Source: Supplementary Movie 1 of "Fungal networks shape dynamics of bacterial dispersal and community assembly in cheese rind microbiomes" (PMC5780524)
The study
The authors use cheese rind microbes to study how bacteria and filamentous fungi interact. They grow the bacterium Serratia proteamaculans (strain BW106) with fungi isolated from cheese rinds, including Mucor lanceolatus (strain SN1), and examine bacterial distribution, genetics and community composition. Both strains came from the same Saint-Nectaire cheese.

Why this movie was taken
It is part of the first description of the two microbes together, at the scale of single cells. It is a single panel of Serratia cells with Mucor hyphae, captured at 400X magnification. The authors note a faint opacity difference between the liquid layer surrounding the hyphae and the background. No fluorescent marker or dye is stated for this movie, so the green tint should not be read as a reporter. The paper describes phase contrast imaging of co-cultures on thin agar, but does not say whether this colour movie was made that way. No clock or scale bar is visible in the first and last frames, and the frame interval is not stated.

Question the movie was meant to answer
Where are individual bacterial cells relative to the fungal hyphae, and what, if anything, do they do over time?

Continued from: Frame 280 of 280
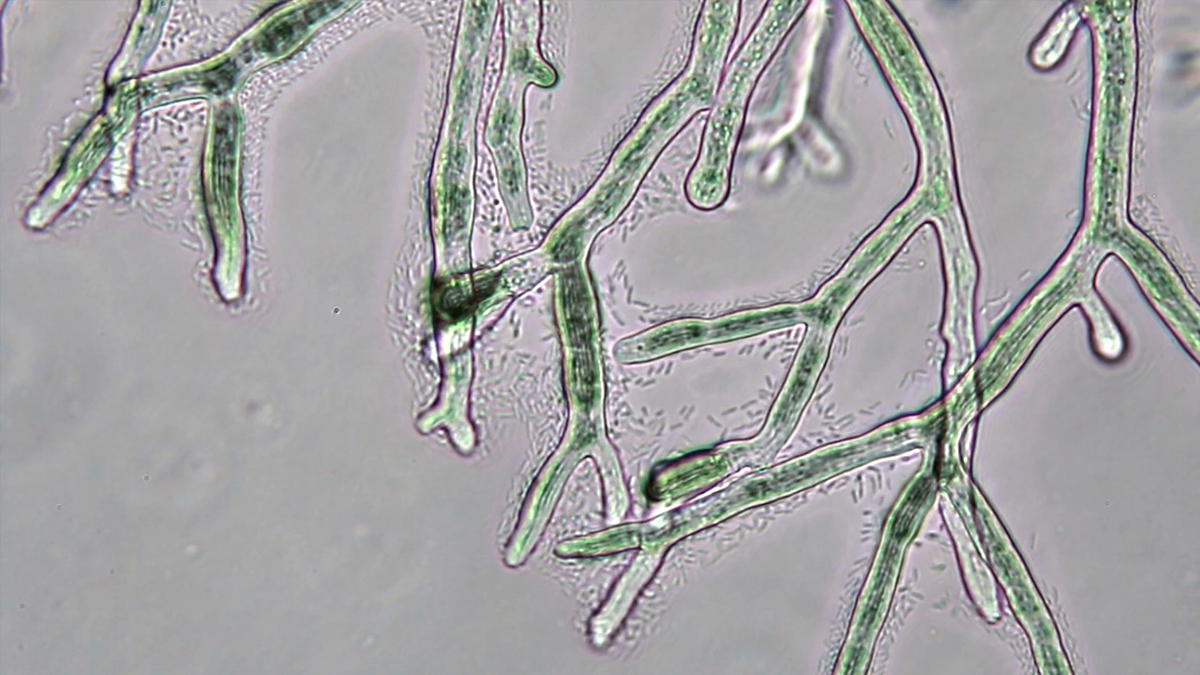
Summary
Mucor's branching hyphae appear to hold a shallow liquid layer along their flanks and between branches, and Serratia lives within it. At frame 1 rods already crowd these spaces while the open background is almost empty. Loose rods change position and angle independently from the first frames to frame 280. Movement is strongest in spaces enclosed by hyphae: the web between the far-left branches, the inside of the central fork and the patch beside the fork-tipped hypha. Along the sparser rim of the small gap, single cells can be followed for about two to four body lengths. They keep a heading for several frames, and the fastest steps are about a third of a body length per frame. Neighbours' directions hardly agree, which argues against a current, and the persistence argues against Brownian motion alone. Flagellar swimming is therefore likely, and the authors also describe these cells as swimming.

Other rods hold their places, including the bent row at the upper gap's edge and aligned cells at the crowded patch's limit. They are probably pinned by thin liquid, attached or jammed. The occupied zone shows no clear spread or retreat, and bacterial numbers show no clear rise. A change of focus near frames 141–150 alters how the hyphal contents look, so small differences in count or activity across it should not be read biologically. Mucor's tips do not advance, so the fungus acts as a fixed scaffold. The real duration is unknown.

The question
The movie answers most of this. Location is clear: from frame 1 to frame 280, Serratia cells lie beside hyphae or between neighbouring branches, many without touching a hypha, and rarely in the open background. Behaviour is also visible: rods swim locally past immobile neighbours, as in the lower right fork at frames 48–62 and around the small gap at frames 120–141 and 183–200, while the oval centre of that gap and the large upper gap stay empty. A confining liquid edge explains this best. The paler tone of the occupied band supports it, although an optical halo could contribute, and in another system Pseudomonas along Pythium hyphae was likewise found within liquid and not in air gaps [PMC13637486]. That flagella drive the movement was not tested, and travel along a hypha over long distances was not shown.

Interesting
First, rods at the outer limit often lie side by side, and many stay put, while swimmers reach this margin and the rows beside it and sometimes fall into line. Capillary forces at a thinning edge could align and trap them, making the margin a site of settlement. I am moderately confident of the pattern, less so of the cause. Adding liquid while tracking cells would show whether they are released.

Second, colonization is uneven: the left and central hyphae carry dense bacteria, while the short side branch on the far right has few. Film depth, fungal exudates or arrival history could explain this. The difference is clear; its cause is unknown. Film-depth measurements and timed inoculation would help separate these.

Third, some Mucor segments hold dense, streaked cytoplasm and others are pale, with no visible streaming. Rod-like bodies shift across the pale side branch in the lower right fork, most simply because cells swim over or under it, though entry into an emptied hypha cannot be excluded. Pale stretches may be vacuolated or emptied, and might leak nutrients differently. This is speculative. Optical sections would show which side of the wall the cells are on, and vacuole and viability dyes, alongside local bacterial counts, would test the rest.

